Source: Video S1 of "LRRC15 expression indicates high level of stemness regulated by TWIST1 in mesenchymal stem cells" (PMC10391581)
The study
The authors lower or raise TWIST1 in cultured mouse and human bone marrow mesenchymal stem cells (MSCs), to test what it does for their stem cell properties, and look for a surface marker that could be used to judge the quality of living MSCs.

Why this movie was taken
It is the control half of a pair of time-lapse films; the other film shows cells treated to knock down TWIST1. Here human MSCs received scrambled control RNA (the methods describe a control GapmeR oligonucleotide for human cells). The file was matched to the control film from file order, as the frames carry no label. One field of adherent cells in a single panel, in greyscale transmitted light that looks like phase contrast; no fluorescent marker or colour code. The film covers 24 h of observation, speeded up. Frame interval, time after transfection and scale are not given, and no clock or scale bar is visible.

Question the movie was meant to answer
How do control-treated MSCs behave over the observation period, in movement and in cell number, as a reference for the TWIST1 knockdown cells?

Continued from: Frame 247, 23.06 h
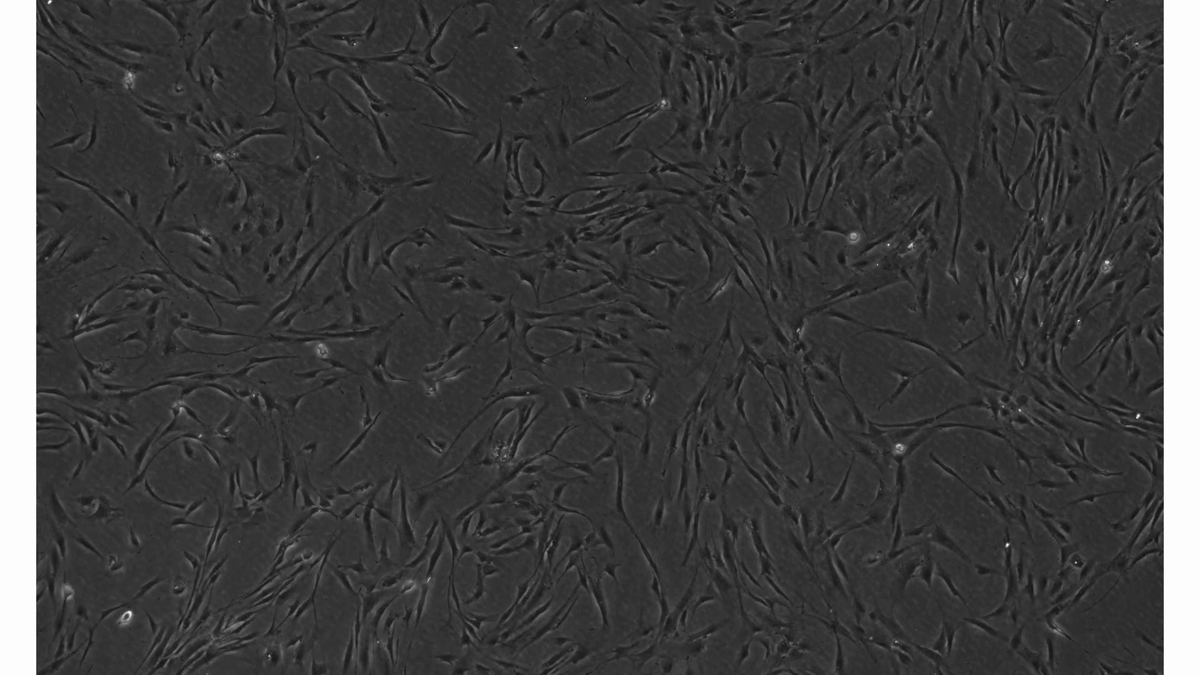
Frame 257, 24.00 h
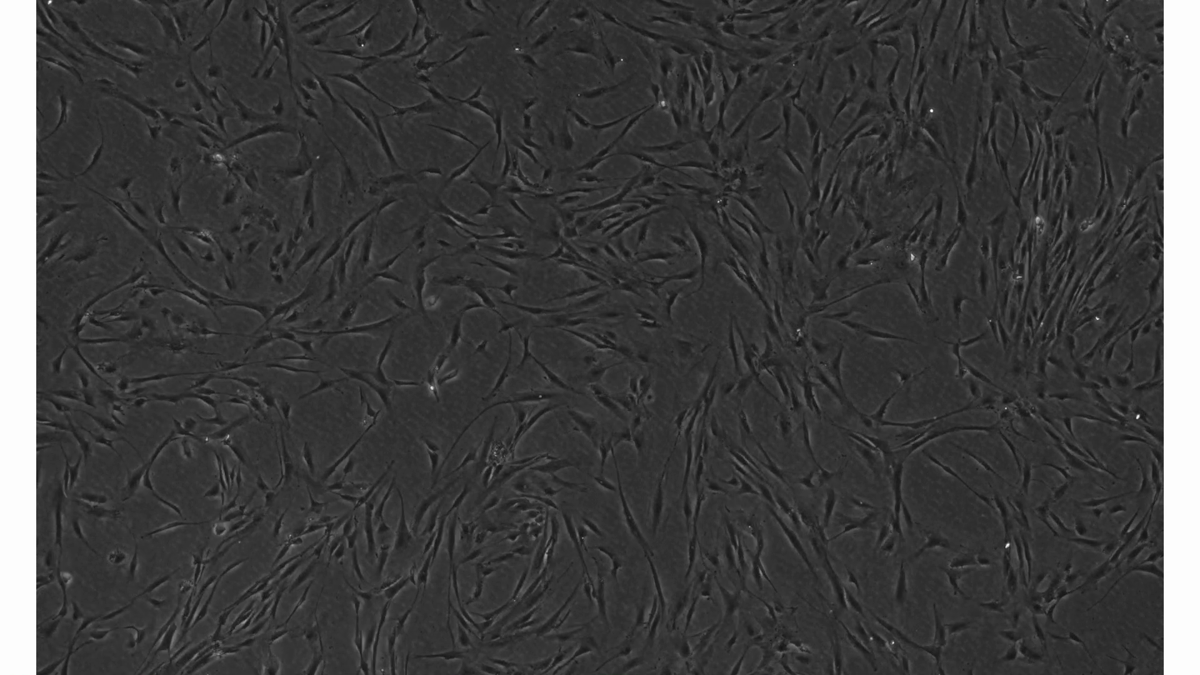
The control MSCs are still dividing out of step as the film ends. Both rounded cells close under the left-hand stream at 23.06 h had flattened by 23.25 h. Beside the arc of cells below, one was compact at 23.72 h, two-part at 23.81 h and replaced by narrow, upright cells by 24.00 h, probably daughters aligning with their neighbours. A cell near the stream's right end was bright at 23.72 h and flat by 23.81 h, while the sphere in the lower-left corner was two-part at 23.34 h and gone by 23.53 h. Spheres still present at 24.00 h have unknown fates.

Spindles now lie in dense, parallel streams on the right and in a whorl just below the bright clump of debris at lower centre, probably through contact guidance. The culture is far more crowded than at the start: about 2.7 times as many dark cell bodies are detected and they cover about three times the area, with a clear rise in every quarter of the field. With so many probable divisions and few apparent deaths, a net gain is the best reading, and immigration can be only part of it. Persistent migration and repeated division are the baseline for the knockdown.

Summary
These human MSCs make contact, migrate and divide as loosely coupled individuals. Each spindle probably crawls by gripping in front through integrins and releasing its rear with myosin, although neither molecule is labelled. At 0.00 h the cells were sparse, in short chains with wide bare areas. From the first hours they exchanged neighbours. Chains broke and re-formed within minutes to hours, and a bridge between strands that formed by 16.03 h parted by 17.53 h. Throughout, scattered cells rounded, became phase-bright, often looked two-part and were replaced by short flat cells, as at 7.88–8.53 h, 13.12–13.41 h and 13.69–13.97 h. This fits mitosis with fast re-adhesion, and the staggered timing fits mostly unsynchronised cell cycles. A few cells probably died instead: one at the left margin blebbed and shrank from 10.12 h, and one below centre, phase-bright since about 1 h, broke into lobes by 14.81 h. Detected cell bodies rose steadily to about 1.4 times the start by 9.00 h, 2.1 times by 16.88 h and 2.7 times by 24.00 h. By then dense parallel streams had formed on the right, with a whorl at lower centre, probably through contact guidance as space ran short.

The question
The movie answers most of it. Control MSCs stay motile for the whole film: dark cell bodies that could be followed for an hour shifted by a median of 7 to 9 pixels from start to finish, with no slowing, although no scale is given. Cell number very probably rises. Cell bodies increased about 2.7-fold and their area about threefold, in every quarter of the field, with repeated probable divisions and few apparent deaths. Touching or branched cells make these ratios approximate. If 24 h is right, they imply a doubling time of roughly 15 to 17 h, or about 20 h by a broader measure of coverage (2.3-fold). Human marrow stromal cells elsewhere divide every 20 ± 4 h (PMC13473582), so division could explain most or all of the gain; immigration was not excluded. The companion knockdown film, measured the same way, shows displacement falling from about 5 to 1.4 pixels an hour, dark cell area falling by about 40% and many rounded bodies collecting. That supports this file being the control, and fits a need for TWIST1 in movement and growth, though one field per condition cannot prove it.

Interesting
Parallel streams and a whorl stand out at 24.00 h. Crowded elongated cells may order one another like a liquid crystal. The bright clump lies at the whorl's upper edge, not its centre, so it is an unlikely focus. Local alignment rose only modestly and unevenly over the film, so my confidence is moderate for the pattern and low for its cause. Orientation maps at several seeding densities, with and without N-cadherin blocking, would test it.

Some strands opened as a member rounded (12.94–13.31 h), and short new cells later lay in line with strands (15.38 h). Mitosis may therefore both break and extend contacts. In HeLa cells, however, mitotic cells loosen from the matrix but hold neighbours more strongly (PMC10104879), and one link here outlasted a nearby rounding (16.03–16.50 h). Confidence is moderate. Tracking with a nuclear label, and comparing link lifetimes with and without a cell cycle block, would test it.

The streaked cell of the first frames drew apart without rounding into two narrow cells (4.1–5.9 h). A long ribbon cell that later occupied the same place slid away from its upper anchorage at about 17.2–17.5 h and left a thread, which another spindle gripped by 21.00 h. Abandoned tails may thus serve as footholds or tracks. My confidence is good for the tail and low for its use, as it is one case. Membrane-labelled cells in two colours, with paxillin staining, would test it.

